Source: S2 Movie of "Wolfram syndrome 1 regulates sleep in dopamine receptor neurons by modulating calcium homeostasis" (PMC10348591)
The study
The authors knock down or mutate wfs1, which encodes an endoplasmic reticulum membrane protein, in fruit flies. They measure sleep and daily activity rhythm, and test dopamine signalling, neuronal activity and calcium handling.

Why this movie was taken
It is the wfs1 RNAi brain of a pair; S1 Movie is the wild-type control. A live adult brain, dissected into haemolymph-like saline, is filmed by confocal microscopy (20X objective). Green is the calcium sensor GCaMP6m (brighter when calcium rises), according to the text expressed in Dop2R (dopamine 2-like receptor) neurons. After baseline images, dopamine (2 mM) is added by pipette; the moment of addition is not stated or marked. One panel, with no labels, clock or scale bar. The Methods give 4 Hz over 250 s, which fits 1000 frames. Which RNAi line was used is not stated.

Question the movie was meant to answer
Does the GCaMP signal in a wfs1 RNAi brain change when dopamine is applied, and if so where, when and by how much?

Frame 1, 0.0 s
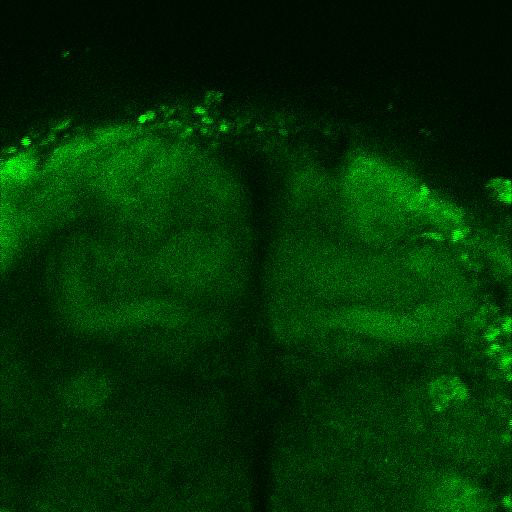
The GCaMP6m reporter is displaying calcium across Dop2R neurons in a live explanted brain, whose two hemispheres flank the dark midline. Diffuse signal fills the synaptic neuropil, where fine neurites are too densely packed to resolve. A brighter band runs toward the midline on each side, bending into a clear L in one hemisphere and into a fainter lateral curve in the other; these are probably mushroom body lobes, a centre for learning and sleep control, whose intrinsic neurons express Dop2R (PMC11781798). The dorsal and dorsolateral neuropil is brighter still, and the small bright spots in the surrounding rind are probably cell bodies, though some could be damaged cells or autofluorescent tissue.

Dop2R is a D2-like receptor. In other work it couples to Gi/o, lowering cAMP and generally damping excitability, so direct action could reduce calcium. Bath dopamine also reaches other receptors and circuit partners, however, so a rise is possible. Wfs1 sits in the ER membrane and is linked to ER calcium handling; its knockdown could alter calcium release or the response to dopamine.

The brain may be at baseline, but one frame cannot show that, nor whether this calcium level is abnormal: brightness also depends on reporter expression and depth, and a slight tilt could explain the differences between hemispheres.

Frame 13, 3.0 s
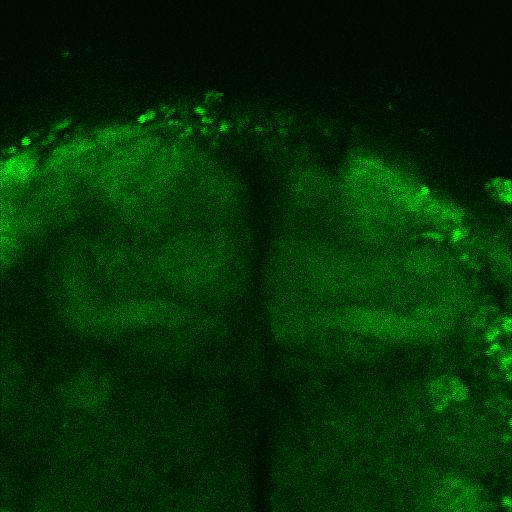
The Dop2R neurons are already losing GCaMP6m signal, everywhere at once. Over these three seconds the dorsal neuropil drops about 4 to 5% and the probable mushroom body lobes about 2%, without a flare, a sudden step or a travelling wave.

A fall that starts with the recording has several possible causes. GCaMP6m often dims in the first seconds of illumination as the reporter bleaches or settles into a steady photochemical state. Calcium could also be falling, either because the neurons are recovering from handling or because dopamine is already acting through Gi/o-coupled Dop2R. A small focal shift would dim some regions more than others.

The uneven size of the loss hints that more than simple bleaching is at work, but three seconds cannot separate these. With wfs1 knocked down, no spontaneous ER-driven burst shared by many neurons appears in this short window; neurons firing out of step could still cancel out in the blurred neuropil.

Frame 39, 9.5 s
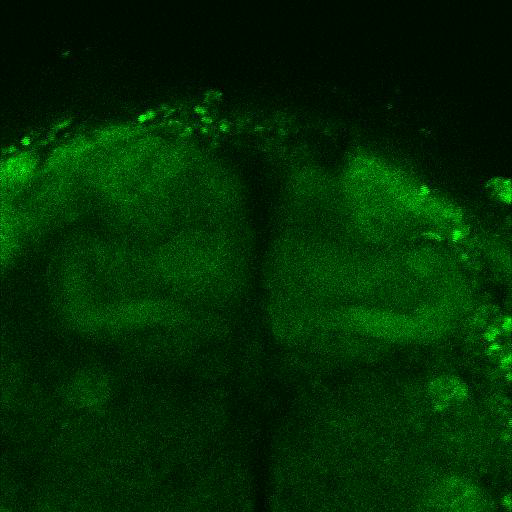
The Dop2R neurons keep losing GCaMP6m signal, and the loss now differs clearly between regions. By 9.5 s the dorsal and dorsolateral neuropil is 11 to 15% below its starting level in both hemispheres, and the neuropil ventral to the lobes is about 8 to 11% down, while the probable mushroom body lobes have lost only about 5%. The decline is smooth, with no step that would mark the drug's arrival.

Bleaching alone would be expected to remove a similar fraction from tissue under the same illumination, so the threefold difference suggests something else as well. Dop2R neurons in the dorsal neuropil may really be lowering their calcium, as Gi/o inhibition or a quieting circuit would do, or that tissue may be moving out of the focal plane faster than the lobes. Direct inhibition, reduced input and focus all remain possible.

No large synchronous calcium burst interrupts the fall in this wfs1 RNAi brain.

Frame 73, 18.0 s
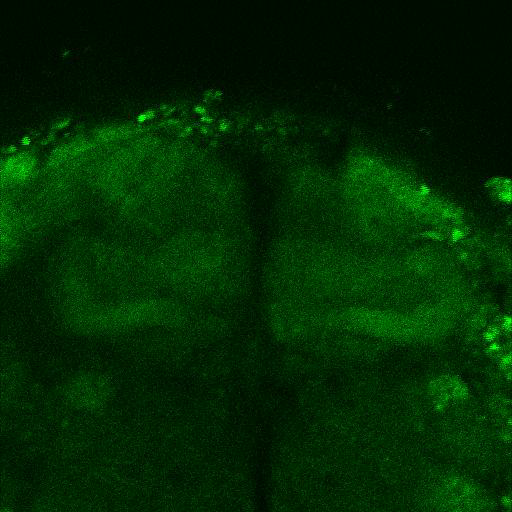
The Dop2R neurons continue a smooth, region-specific loss of GCaMP6m signal. By 18.0 s the dorsal and dorsolateral neuropil of both hemispheres has lost roughly a fifth of its starting signal, and the ventral neuropil 14 to 19%, while the probable mushroom body lobes are down only 7 to 10%. Nothing flares, and no front moves in from the brain surface.

The symmetry across the midline fits a process shared by both hemispheres, such as reduced calcium in dorsal Dop2R arbors. The size of the dorsal loss makes bleaching alone an unlikely cause, since the bright rind spots along the dorsal edge have dimmed by only about 5%; some of those spots may be autofluorescent, so they are an imperfect reference.

The explant is also sliding slightly within the plane, so some depth movement is likely. Gi/o inhibition through Dop2R remains possible, but a signal that has been falling since the first moment gives no separate baseline against which to credit dopamine.

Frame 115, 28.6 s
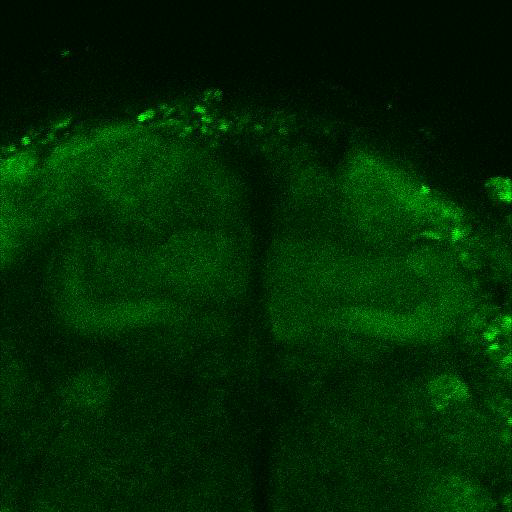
The Dop2R neurons are still losing GCaMP6m signal, but regions begin to part ways. The dorsal neuropil falls a further 7 to 8% of its starting level, reaching 27 to 31% below it, and the ventral neuropil keeps falling on both sides. The probable mushroom body lobes are 9 to 13% down. In the round profile ventral to the L-shaped lobe the fall has nearly stopped, at about 10% below its start.

A loss that levels off in one structure while it continues in its neighbours is not simple uniform bleaching. If this is calcium, Dop2R neurons in different neuropils are settling at different rates, as expected if they differ in receptors or in ongoing input. The dorsal texture is also altering slowly, so part of the dimming is probably different tissue coming into the plane.

There is still no abrupt change to date dopamine's arrival, and no sign of large spontaneous release from the ER. That does not show that the stores are normally filled, which only a challenge could test.

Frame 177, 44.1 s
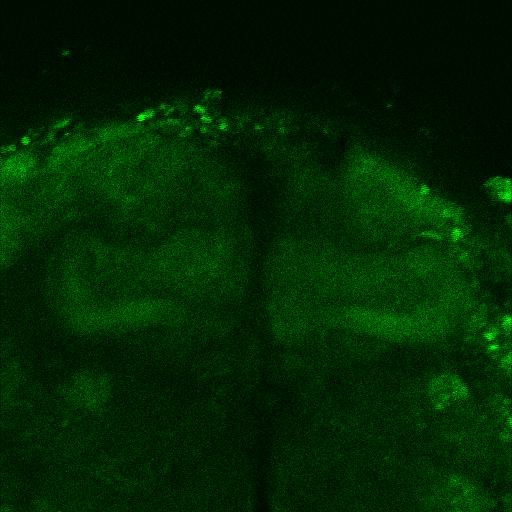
The Dop2R neurons of the probable mushroom body lobes stop losing GCaMP6m signal, while the dorsal neuropil goes on dimming. The L-shaped lobe reaches its lowest level, 11 to 12% below its start, at about 38 to 50 s, and the opposite lobe is slowing at about 16% down. The profile ventral to the L has been level since about 31 s. The dorsal neuropil falls to 35 to 38% below its starting level, and the ventral neuropil dims too, much more on the side away from the L.

A lobe loss of this size could be early bleaching reaching a plateau. The dorsal loss is three times larger and needs another cause: lower calcium in those Dop2R arbors, movement out of the focal plane, or both. The streakier dorsal tissue supports some depth change, since calcium cannot redraw fibres, though fine tracts would also stand out if diffuse signal around them fell.

Gi/o inhibition could produce such a slow fall, but nothing marks its onset. No large shared calcium burst appears.

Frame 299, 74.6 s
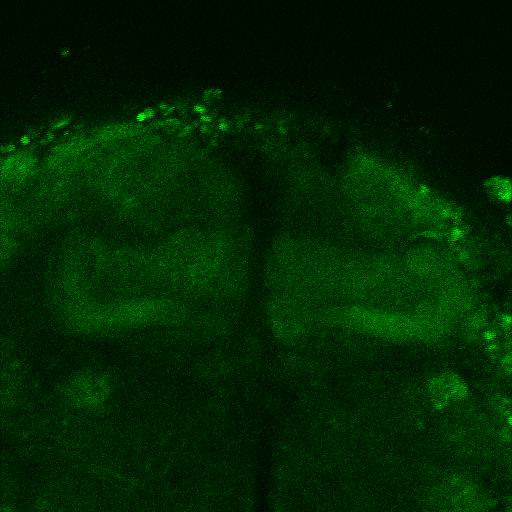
The Dop2R neurons now change in opposite directions. GCaMP6m signal in most of the probable mushroom body lobes begins to climb, by 1 to 2% of its starting level over the interval and by about 4% along the lateral curve opposite the L; the main band there only bottoms out at about 57 s. The round profile ventral to the L gains 6%. The dorsal neuropil meanwhile loses another 5 to 8%, to 41 to 46% below its start, though the fall is slowing.

Bleaching cannot raise a signal, so the lobe rise needs returning calcium or new tissue in the plane. The lateral curve and the rounded profile above it were present from the beginning; they stand out more now partly because the neuropil around them has dimmed. Several bright spots in the nearby lateral rind fade, and the explant has slid slightly, so depth movement contributes.

A slow calcium rise in lobe neurons alongside a fall in dorsal ones would fit bath dopamine acting through several receptors and circuit partners, but without a marked addition this remains a guess.

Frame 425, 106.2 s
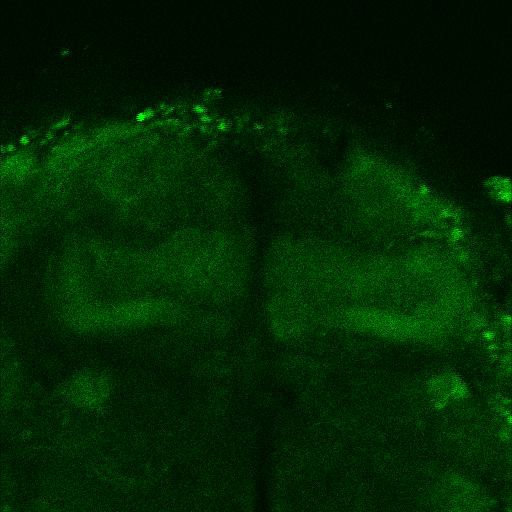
The Dop2R neurons of the probable mushroom body lobes keep raising their GCaMP6m signal, by about 2 to 3% of the starting level across this interval and 5 to 6% in the lateral curve opposite the L. Both paired ventral profiles brighten too, by about 5 and 2%. The dorsal neuropil reaches its lowest level at about 104 s, 42 to 49% below its start, and stops falling.

The end of the dorsal fall ties the two patterns together: the whole brain was dimming early, and the lobes simply turned upward some fifty seconds before the dorsal tissue. A slow calcium recovery that starts at different times in different neurons would look like this. The explant's sideways slide has also come to rest, so settling of the tissue may have helped to end the dimming.

The climb is gradual, without oscillation or a flare. If dopamine is present, these wfs1 knockdown neurons respond slowly and by small amounts; the unmarked addition leaves open whether the drug is the cause.

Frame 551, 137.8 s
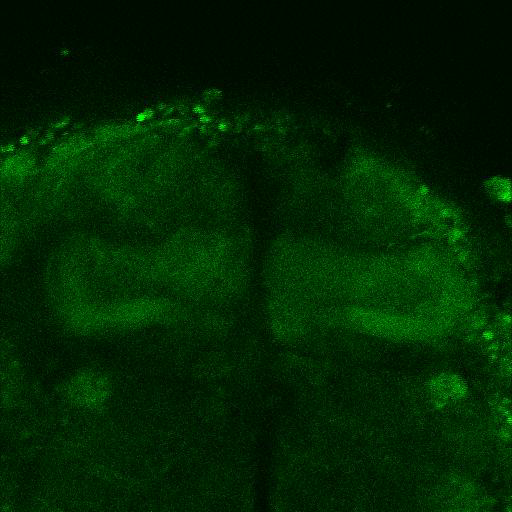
The Dop2R neurons are now slowly gaining GCaMP6m signal in most of the central brain. The probable mushroom body lobes rise by about 1 to 4% of their starting level over these thirty seconds, the lateral curve opposite the L by 7%, and the paired ventral profiles by 4 to 6%. The dorsal neuropil gains 1 to 2% from its low point, and its far lateral edge stays flat.

The profile ventral to the L brightens as a whole with its internal pattern largely kept, so a rise of calcium in that structure is more likely than new tissue filling it in. The steady rise in both profiles also supports a paired structure responding alike, although I cannot settle its identity.

A rise this gradual, shared by neighbouring neuropils, suggests slowly increasing tonic activity or calcium entry rather than bursts of ER release. Dopamine acting through receptors other than Dop2R, or relief from inhibition upstream, could drive it; recovery of the explant without the drug could as well.

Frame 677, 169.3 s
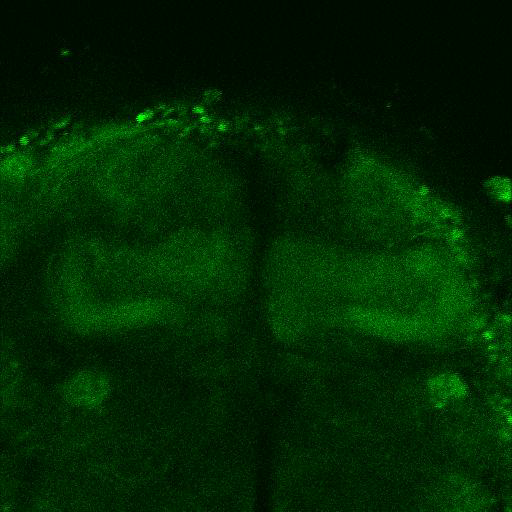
The Dop2R neurons continue their slow gain in GCaMP6m signal. The lateral curve opposite the L rises by another 8% of its starting level and now stands about 11% above where it began; the profile ventral to the L is about 13% above. The L-shaped lobe has come back close to its starting level, while the main band of the opposite lobe is still about 10% below. The dorsal neuropil creeps up by 1 to 2% and remains far below its start.

The gain is strongest in particular structures, with their outlines and fine texture nearly unchanged. This favours calcium rising in those Dop2R neurons over a change of plane, though a slow tilt could still add to it on the side opposite the L.

Signal above the starting level cannot be mere recovery of what was lost by dimming, so some neurons here are probably more active than at the outset, or calcium is cleared from them more slowly. Gi/o inhibition through Dop2R would not by itself raise calcium, so if dopamine is acting, other receptors or circuit partners must be involved.

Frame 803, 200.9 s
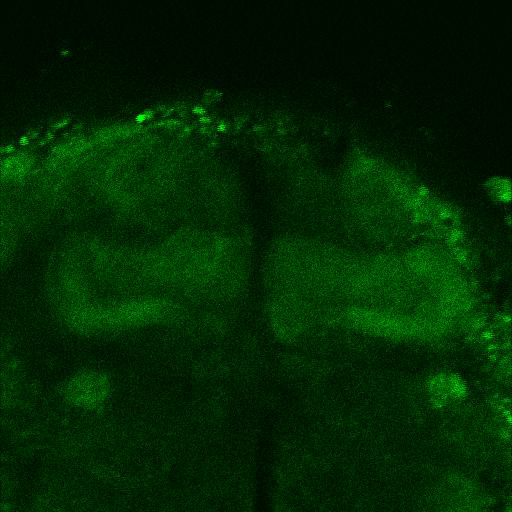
The Dop2R neurons keep gaining GCaMP6m signal at nearly the same slow pace. The lateral curve opposite the L reaches about 18% and the profile ventral to the L about 19% above their starting levels; its partner climbs to about 4% below its start. The probable mushroom body lobes add 2 to 4%, leaving the L-shaped lobe slightly above where it began, and the dorsal neuropil adds about 1 to 3% while staying far below.

Both ventral profiles brighten together without losing their internal pattern, so a calcium rise in this paired structure is the simplest reading. The near-linear climb, with no plateau, suggests a slow process such as gradually increasing excitability or a drifting balance of calcium entry and removal, rather than a single release of ER stores.

If dopamine was added early, this could be the late phase of a response relayed through the circuit. No local flare or wave has appeared so far in this wfs1 RNAi brain.

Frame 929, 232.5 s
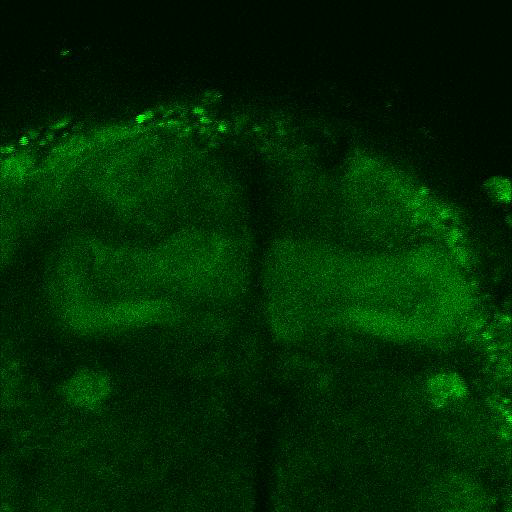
One small group of Dop2R processes, or perhaps a single cell, abruptly raises its calcium. In the neuropil ventral to the lobe opposite the L, between its paired profile and the midline, a compact spot roughly doubles its GCaMP6m signal between about 205 and 222 s and then holds that level. The tissue immediately around it barely changes and its borders stay put, so a local calcium rise is far more likely than a shift in depth.

The climb takes about fifteen seconds and does not decay, unlike a brief burst of spikes. Sustained depolarisation, lasting calcium entry or failing calcium clearance in that cell could each do this; a damaged cell filling with calcium is possible too. It does not spread to its neighbours.

Elsewhere the slow gain goes on: the lateral curve opposite the L stands about 25% and the profile ventral to the L about 27% above their starting levels, and the L-shaped lobe 5 to 8% above. The dorsal neuropil rises 2 to 3% but is still well below its start. Whether dopamine caused the local response cannot be told, since its addition is unmarked.

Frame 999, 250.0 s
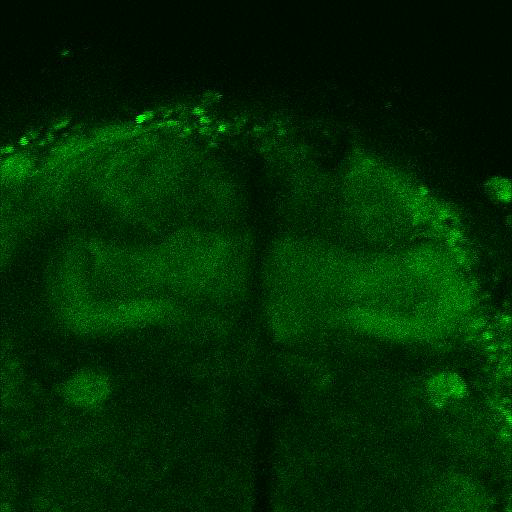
The Dop2R neurons end the recording with some regions above and others well below their starting GCaMP6m signal. The lateral curve opposite the L and the profile ventral to the L finish about 30% up, the L-shaped lobe about 7 to 11% up, and the main band of the opposite lobe 6% down. The dorsal neuropil remains 32 to 43% below its start despite a slow recovery. The compact spot ventral to the lobe opposite the L holds its raised level without spreading, so that cell or process keeps its calcium high.

The slow rise has not reached a plateau. It argues against neurons that are silent or unable to change their calcium, but it is small and gradual. If dopamine was added, this fits a weak or delayed response after wfs1 knockdown; slow change in the explant and residual depth movement could contribute. In wfs1-deficient mammalian neurons, release of ER calcium through IP3 receptors is reduced (PMC4951053), one way a response could be blunted. A drug-free recording, a depolarising challenge and traces from several brains would be needed to credit Wfs1 loss.

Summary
Dop2R neurons in this live wfs1 RNAi brain did not hold a steady GCaMP6m signal. The whole brain dimmed from the first moment, then partly recovered. The dorsal neuropil fell 42–49% by about 104 s and ended 32–43% below its start. The probable mushroom body lobes fell only 11–17%, turned upward at about 38–57 s, and by 250 s ended from 6% below to 11% above their start. The lateral curve opposite the L-shaped lobe and the profile ventral to the L ended about 30% above. One compact spot in the ventral neuropil doubled its signal between about 205 and 222 s and stayed high.

In other work, Dop2R couples to Gi and opposes the Gs-coupled dopamine receptors (PMC9407311), and Kenyon cells carry both types (PMC11781798), so dopamine could move calcium either way. Early bleaching and a small movement of the explant probably contribute to the fall: the dorsal fine texture changed as it dimmed. The later rise and the spot cannot be bleaching, and occurred with structure largely preserved.

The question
Yes, the signal changes, but it cannot be firmly assigned to dopamine, whose addition is unmarked. Averaged over the tissue, it falls 28% by about 82 s and ends about 18% below its start. There is no abrupt step to date the drug.

The wild-type movie behaves very differently. Its signal dips about 6% in the first 9 s, then climbs to 40% above its start by about 200 s; the dorsal neuropil and probable lobes roughly double, and a region beside the midline more than triples. Its ventral neuropil only falls 12–14% and stays low, which suggests that an early loss of that size comes from imaging. The lobe loss in the RNAi brain is in that range; the dorsal loss is much larger. Compared with the control, the wfs1 RNAi brain lacks the large early rise and shows a smaller, later one. This fits a blunted response, but it is one brain per genotype, imaged in somewhat different planes, so Wfs1 loss is not proven to be the cause.

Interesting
1. The dorsal neuropil dims where the wild-type dorsal neuropil rises within about 10 s. Dop2R inhibition unmasked by a missing excitatory response is one possibility; depth movement and bleaching are others (low confidence). Volumetric imaging with a calcium-insensitive red reference, with dopamine and saline additions, would separate them.

2. The paired round ventral profiles brighten steadily from about 30–60 s, and the one ventral to the L gains most. They could be bundled axons cut across, such as mushroom body peduncles, or compact neuropils. I am fairly sure they are paired and that their calcium rises, but unsure of their identity. Neuropil counterstaining and mushroom body markers would test this.

3. A single compact spot doubles its signal over about fifteen seconds and stays bright while its surroundings do not change, so its calcium probably rose locally (high confidence); a dying cell could also do this. No large synchronous burst appears. In other work, wfs1-deficient mammalian neurons release less ER calcium through IP3 receptors although basal ER calcium is normal (PMC4951053). Imaging of single cell bodies with an ER calcium sensor, thapsigargin-evoked store release and a final high-potassium challenge would test whether the same limit applies here.

